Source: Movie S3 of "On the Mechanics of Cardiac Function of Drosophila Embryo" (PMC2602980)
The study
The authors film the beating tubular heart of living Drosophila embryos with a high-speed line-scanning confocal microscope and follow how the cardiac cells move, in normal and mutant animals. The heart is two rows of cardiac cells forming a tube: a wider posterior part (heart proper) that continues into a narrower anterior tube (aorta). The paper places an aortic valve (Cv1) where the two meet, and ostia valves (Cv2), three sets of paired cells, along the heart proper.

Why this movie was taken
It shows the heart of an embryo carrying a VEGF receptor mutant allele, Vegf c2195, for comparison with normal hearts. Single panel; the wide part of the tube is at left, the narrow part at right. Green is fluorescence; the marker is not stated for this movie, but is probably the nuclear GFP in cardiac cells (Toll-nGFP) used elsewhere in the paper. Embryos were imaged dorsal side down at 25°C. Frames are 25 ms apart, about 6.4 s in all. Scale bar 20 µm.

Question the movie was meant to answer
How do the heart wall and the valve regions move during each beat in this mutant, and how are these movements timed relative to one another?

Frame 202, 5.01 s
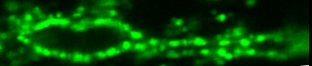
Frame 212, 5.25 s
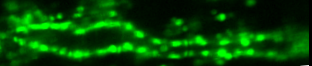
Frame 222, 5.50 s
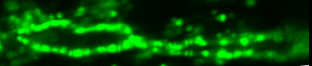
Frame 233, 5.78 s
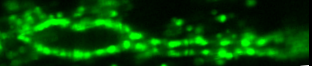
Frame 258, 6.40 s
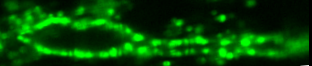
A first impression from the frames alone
Fast activation of the chamber but a long delay at the gate and slow spread beyond it. The chamber, roughly 70 µm long, starts to move from rear to front within about one frame. The gate cells turn inward only about 0.1 s after onset and meet at 0.20-0.25 s. The near aorta, about 20 µm farther, closes about 0.1 s later still, and the far aorta narrows a few tenths of a second after that. If these are active contractions, apparent spread is roughly tenfold slower beyond the chamber. A slow zone at the junction would work like an atrioventricular delay, letting ejection finish before the outlet closes. Early widening of the gate may hide its true activation time.

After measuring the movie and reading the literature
Fly embryo heartbeat slows entering the aorta
In the two living fly embryos measured, one mutant and one normal, the wide heart chamber squeezed almost all at once while the closing movement crept into the narrow aorta several times more slowly, and in one of the mutant's five beats it stopped short of the aorta.

The fly embryo's heart is a wide chamber opening through a narrow gate into a thin aorta. What could not be tested comes first: these movies show movement, not calcium or voltage, so late electrical activation is inferred. One test went against the first reader. Projecting the slow front back to the chamber edge leaves no consistent pause at the gate (-32 to +38 ms in S3, -5 to +9 ms in S1). A change of speed is enough; a node-like hold is not needed.

The timing itself is real. In 5 of 5 beats of one mutant embryo the chamber starts inward almost together (about 0.5 ms per um). The gate first widens and turns inward at 113-130 ms. The near aorta, about 20 um on, follows at 205-223 ms and closes in 4 of 5 beats. The front beyond the chamber runs at 222-332 um/s, about 5-9 times slower than in the chamber. Far-aorta narrowing is mostly a slow return to rest. A normal embryo shows the same order in 5 of 5 beats, with a front of 298-386 um/s, so the delay is not peculiar to the mutant.

Is the late closure active? The source paper plots the lag and calls these regions passive (Fig 3C). Against that, the gate passes its resting width before the chamber reaches its minimum in 5 of 5 beats and goes on to two-thirds of rest. In beat 1 the chamber refilled about 0.1 s later than usual, yet gate and near aorta closed on time. In beat 2 the chamber refilled but the near aorta never narrowed below rest. The last two are single events. Also, in beats 2-5 the aorta closes about when refilling begins, so suction may help, and a cell near the lumen could have propped it open in beat 2.

The mutant larva (S4) gives mixed support. Its front segment beat alone once in 9 and led in 7 of 8 paired beats, with a step across about 10 um, which suggests a weak link. But each side moved nearly together, so no slow spread is seen there, and the segment cannot be matched to the gate with certainty.

Gate closure starts with 17-22% of the chamber stroke left: late, but not after ejection.

The paper says that in this mutant the gate closes as the heart contracts (Fig 4). In Movie S3 it opens first, 5 of 5. The nearest known cases are the paper's own lag and conduction block in adult flies (PMC10130661). Calcium imaging during a missed beat would decide.

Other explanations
1. Passive gate and aorta, closing by recoil or refill suction (the paper's reading, Fig 3). For: both widen first; the paper sees lateral motion; in beats 2-5 near-aorta closure coincides with early refilling; the far aorta fits recoil. Against: gate below rest before the chamber minimum (5/5), usual timing in beat 1 despite late refilling (1 beat), no closure in beat 2 (1 beat). About 20%.
2. Simultaneous activation, with anterior cells weaker or slower and held open by pressure. This is the first reader's own refuter. For: the gate is pushed open until +75-100 ms and the near aorta until about +175 ms; no calcium record. Against: progressive front in S1. Untested; about 15%.
3. Imaging artefact. Scan skew is at most one 25 ms frame, against lags of 100-220 ms in 10 beats of two embryos; under 3%. Sub-frame slopes inside the chamber could be affected.
4. Beat 2: a round cell near the aorta lumen (x about 163) propped it open. A similar cell is present at beat 5, when the aorta closed. One event; not excluded.
5. Mutant effect. The delay is in the normal embryo too; the missed closure (1/5 mutant, 0/5 normal) could be mutant-related or chance.

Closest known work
Nearest: PMC2602980 (source, opened): same lag in Fig 3C, read as passive. Left as new: the front speed beyond the chamber in two embryos, closure of the gate past rest before the chamber minimum, and one missed aortic closure.
PMC10130661 (passages opened): review; conduction block in adult flies on a high-fat diet (front and back at different rates). Same kind of event; different stage and cause, and block is only inferred here.
PMC11925464 (passages opened): larval/prepupal valve opening and flow; the passages found give no activation delay along the tube.
PMC13156796 (passages opened): Pvr is needed for larval valve cells, but embryos lack differentiated valve cells, so the embryonic closure cannot be credited to mature valve cells.
PMC5825839 (opened by keyword): embryonic outflow anatomy; no match for beating or delay terms.
PMC10154624 (search opening only): rabbit AV delay; analogy only.

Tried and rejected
Raw wall-peak gaps in the gate and aorta jumped when walls merged; replaced by axis brightness and second-moment width. Far-aorta timing rejected as evidence of a wave. S2 too dim. AV-node-like hold tested by extrapolating the front back to the chamber edge: no consistent hold; in beat 2 the fit has few columns and gives -32 ms. S4 cannot be matched to the gate with certainty, and there is no normal larva. S1 is a colour-coded display movie with intensities recovered by inverting the colour map; its scale (0.76 um/px from its bar) differs from the paper's 0.625, so its speeds depend on the bar. Beat 1 of S3 starts at the first frame, so its onset is uncertain by up to about a frame. Ten literature searches; absence of a report holds only within that reach.

